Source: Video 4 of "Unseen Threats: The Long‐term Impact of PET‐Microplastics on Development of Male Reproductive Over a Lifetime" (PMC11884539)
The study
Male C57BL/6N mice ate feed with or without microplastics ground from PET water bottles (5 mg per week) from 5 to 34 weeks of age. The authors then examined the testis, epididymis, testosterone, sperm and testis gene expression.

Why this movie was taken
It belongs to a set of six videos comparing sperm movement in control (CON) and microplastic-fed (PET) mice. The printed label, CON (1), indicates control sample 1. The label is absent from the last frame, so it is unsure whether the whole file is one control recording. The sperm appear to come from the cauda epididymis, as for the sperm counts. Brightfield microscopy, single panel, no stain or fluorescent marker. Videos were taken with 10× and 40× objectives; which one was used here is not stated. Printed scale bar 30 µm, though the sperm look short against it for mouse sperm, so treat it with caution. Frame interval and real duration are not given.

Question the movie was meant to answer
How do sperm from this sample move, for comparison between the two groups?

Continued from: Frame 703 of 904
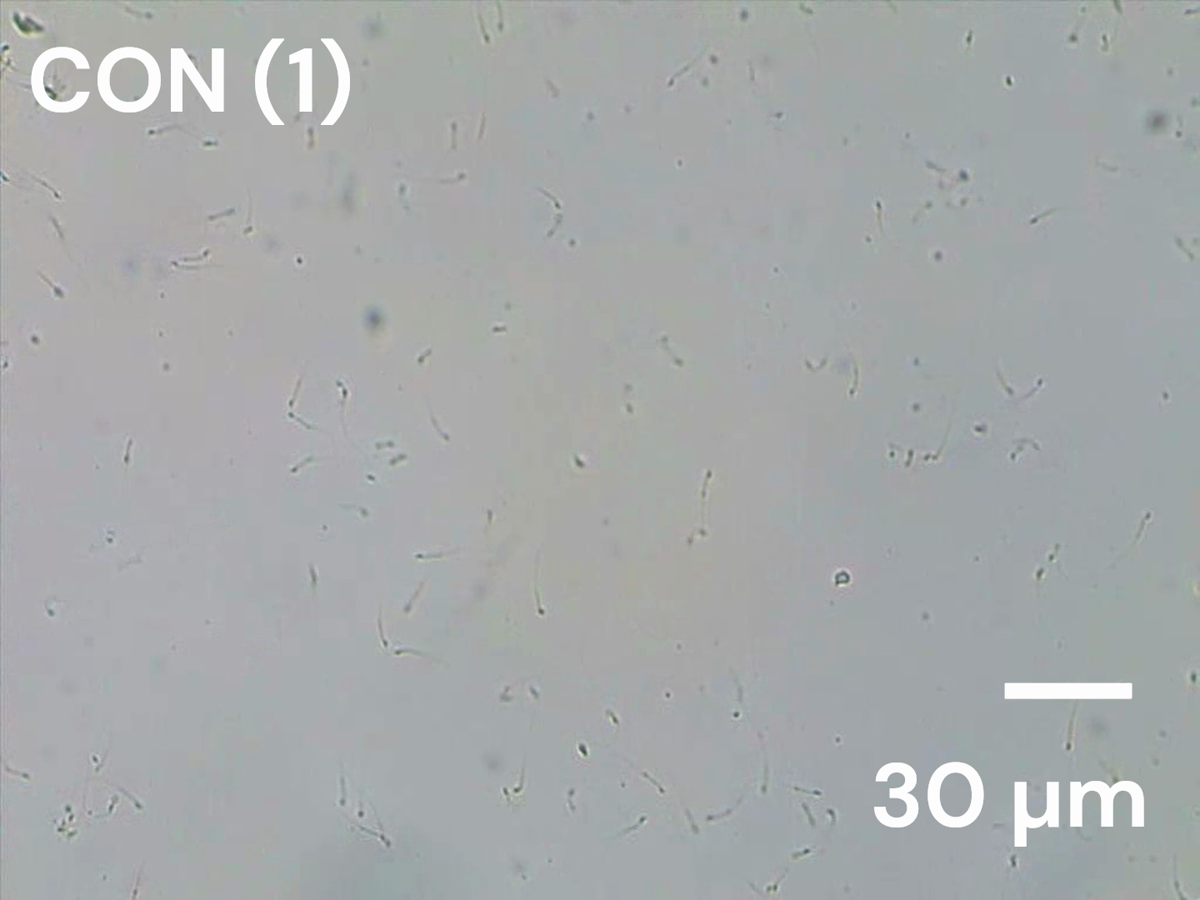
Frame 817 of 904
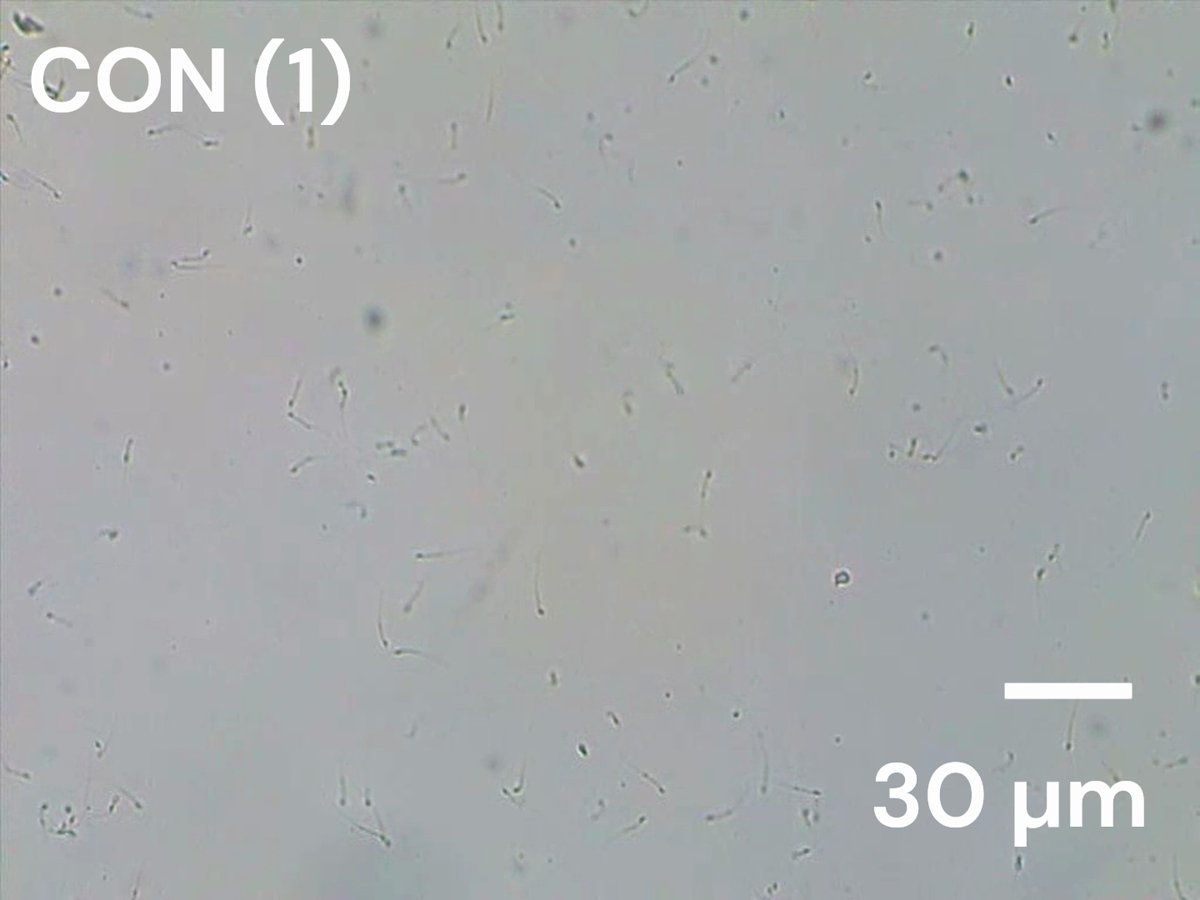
One swimmer now gives an especially clear case of sustained progression: starting well below the left-hand group, it hooks, straightens and climbs through the group by several visible body lengths, ending across the head of a long-tailed stationary sperm. It crosses crowded space without being trapped, so its flagellum delivers net thrust even with large bends, and rolling probably helps keep the route fairly straight.

Farther left, two neighbours separate functionally. One keeps changing shape on a single spot, while the other travels away, down and sideways. They share the same fluid, so the first is probably held by adhesion or turning tightly, not slowed by the medium. Another sperm below the upper row swims down toward the left-hand group by more than a body length while a climber approaches from below, and elsewhere a swimmer descends beside a stationary sperm, though overlap confuses its identity.

The sperm at the motionless cell's tail end remains in place, now sideways. Most immobile sperm keep their curves, so mixed motility continues without obvious decline.

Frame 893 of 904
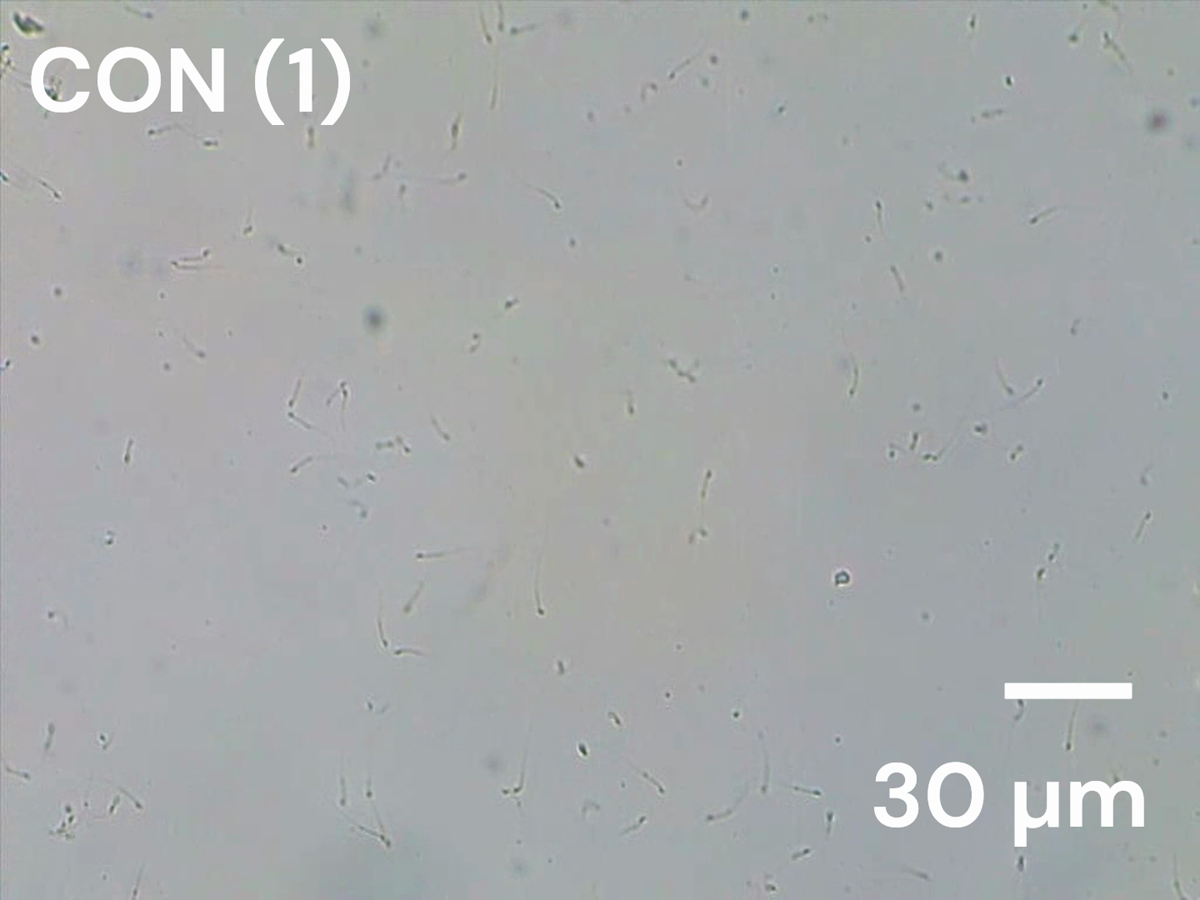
Sustained self-propulsion continues almost to the end of the file, and contact still does not trap every swimmer. The sperm that had reached the head of the long-tailed cell in the left-hand group probably leaves it and climbs on, up and sideways, to a small stationary body well above the group. A second sperm, starting between that group and the centre, climbs by a few visible body lengths. Its flagellum hooks, shortens and reopens while its heading barely changes, again consistent with rolling that averages out a lopsided beat.

A third sperm swims sideways toward what is probably the upper deep-bending cell, and their overlap forms a zigzag; whether they touch or lie at different depths is unclear. In the upper middle, two neighbours diverge, one climbing and the other moving sideways and down, which argues against flow.

The sperm at the motionless cell's tail end remains in place, rehooked, consistent with its tether. Most immobile sperm keep their curves, so mixed motility persists without visible decline.

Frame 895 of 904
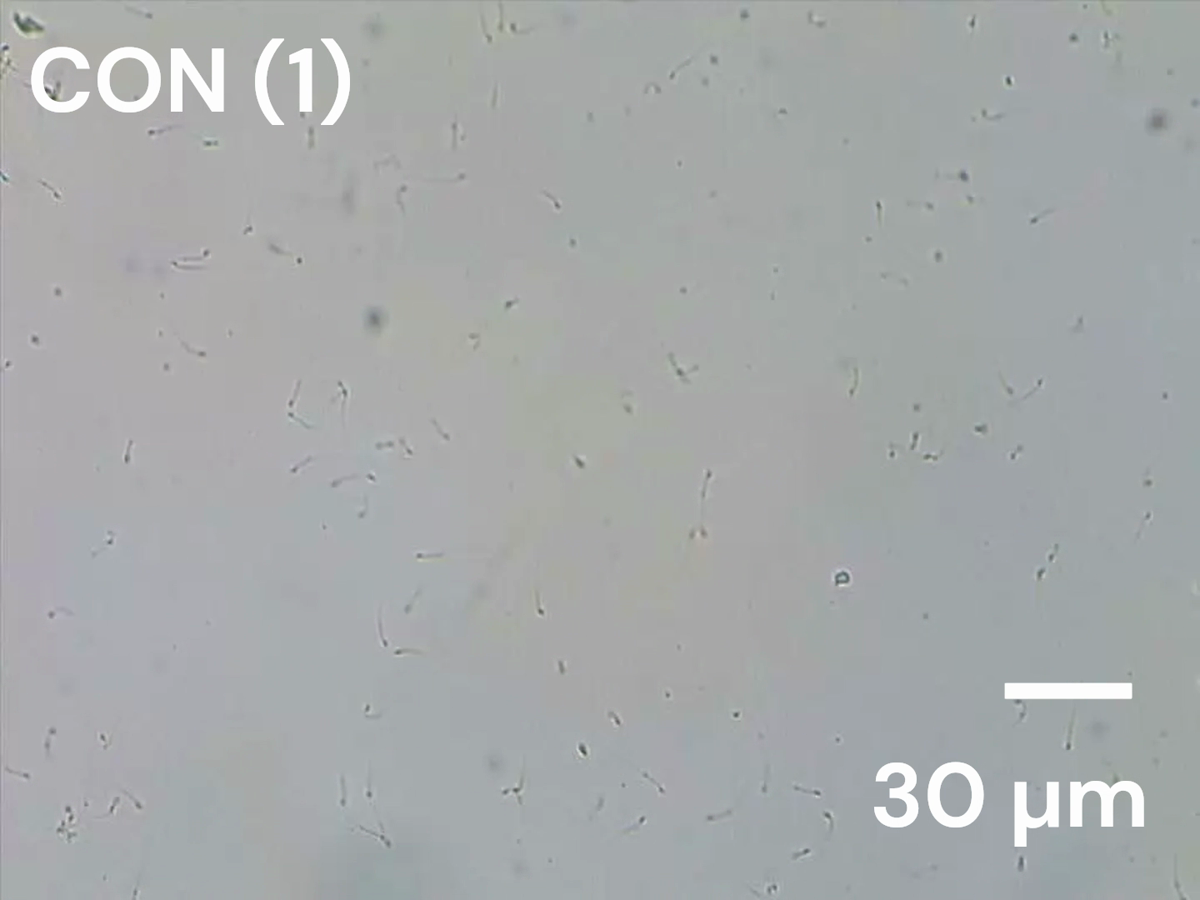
Motile sperm rebend their flagella almost on the spot over these two frames, so the beat again outpaces visible travel and most identities are fairly secure. Just below the left-hand group of crowded cells, one sperm swings its tail from lying sideways to standing upright above the head, while the head scarcely moves. Another, lower down, turns a shallow tail arc into a sharp hook. Such changes point to dyneins actively bending the axoneme. On the right of the upper middle, a steep streak becomes a sideways arc, so that cell bends and probably rotates too.

Within the group, two separated spots become one continuous, gently curved sperm, probably as its midpiece and tail tilt into focus. The central overlap opens from a zigzag into a branched shape, showing that contact or close passage has not stopped bending there. The sperm at the motionless cell's tail end is now a small arch, still in place. Most immobile neighbours keep their curves; their fading thin tails probably reflect image clarity.

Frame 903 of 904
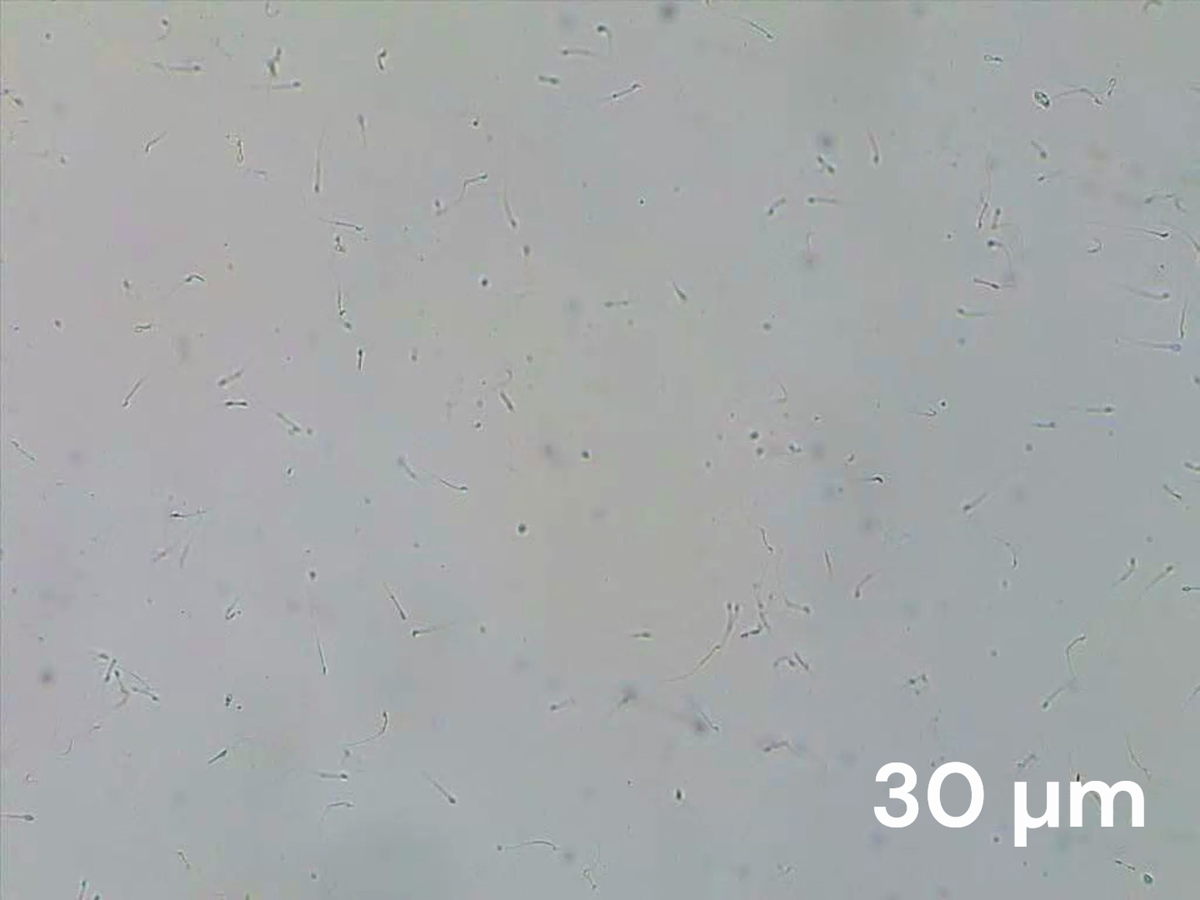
The last stretch of the labelled control recording still shows active bending. Above the left-hand group, one sperm opens its arched tail into a straight, oblique streak, with its head barely shifting. Within the group, another turns from a sideways arc to an oblique streak, and just below it a third lets its upright tail swing back to the side, while stationary neighbours keep their curves. Axonemal dyneins are evidently still cycling in part of the population, so mixed motility lasts until the cut.

The final frame shows a different set of sperm. Even the cells that had stayed immobile throughout are replaced together, along with the round particle, which swimming cannot explain. It must be another field, perhaps another sample, and without the label its group is unknown. These sperm lie singly or in small clusters, some with sharply bent or looped tails and many with longer visible tails, probably because focus is better. A single image cannot tell beating from fixed bends, so it says nothing about their motility and should not be counted with this control.

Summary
Each mouse sperm carries its own motor. Axonemal dyneins, known to run on ATP from mitochondria and glycolysis, slide microtubules to bend the flagellum, and these bends become travel only if they yield net thrust. From frame 1 to the end of the labelled recording (frame 901), the sample stayed mixed. Dozens of sperm kept their position and tail curve throughout. A smaller set beat in place on a steady rhythm: the central cell repeated its shape about every 12–13 frames and the cell at a motionless neighbour's tail end about every 15–16, with its curl returning to one side around a probably held head (frames 601–619). About twenty sperm (17–22 at eleven times checked) swam progressively at any moment, typically gaining about two visible body lengths per 100 frames; one climbed through the left-hand group by several (703–817). Neither the number of swimmers nor their pace declined. Their headings covered all directions, while about a dozen stiff, non-beating cells slid in one shared direction at about a tenth of that pace; a weak current therefore exists but cannot explain the swimming. Frame 903 shows a different, unlabelled field and is excluded.

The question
The movie answers the question for this one field. Many sperm swim progressively on fairly steady headings (frames 245–437, 437–551, 703–893), some beat without leaving (601–619) and many never move (compare frames 1 and 703), so immobile cells are not by themselves a sign of PET exposure. Pace per frame and beat period in frames can be read, but true speed, beat frequency in hertz and a reliable motile fraction cannot, because timing is missing, the scale is doubtful and some dark bodies may not be sperm. The comparison needs care. The companion files labelled CON (2) and CON (3) hold this same footage under other labels, down to the stray last frame, so the three control videos show one field, not three replicates. The three PET files are different fields and, over a 320-frame stretch tracked in the same way, show none, none and about one swimmer at a time at most. That contrast is large and in the direction of impaired motility, but with a single control field it could also come from sample handling, temperature or choice of field.

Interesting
First, some sperm beat for hundreds of frames without travelling. For the cell at the motionless tail end, head tethering is likely: in other mouse sperm, attachment at the head base stops rolling [PMC4354980], which would leave its one-sided beat uncorrected. The central cell may be tethered too, whereas the upper deep-bending cell slowly shifts by more than a body length over the file, so tight turning or a weak hold fits it better. Moderately sure. High-speed imaging on non-stick and sticky coatings, with CatSper blocked or CatSper-null sperm, would separate these.

Second, many immobile sperm keep one tail curve throughout. They may be dead, quiescent, stuck or in ATP-depleted rigor. The few that slide with the current are unattached, so for them adhesion is not the reason the tail is still. The immobility is sure; the cause is unknown. Viability staining, bicarbonate or cAMP stimulation, and ATP added after demembranation would distinguish these.

Third, swimmers meet or cross other sperm and continue: two head-on passes below the left-hand group (frames 81–97 and 137–153), a pass over the central cell (323–369) and a meeting that ends in opposite headings (489–513). Strong sperm-to-sperm adhesion therefore seems uncommon here. Moderately sure, because some may pass at different depths. Three-dimensional tracking with labelled heads could measure true contacts and whether PET exposure changes sticking.

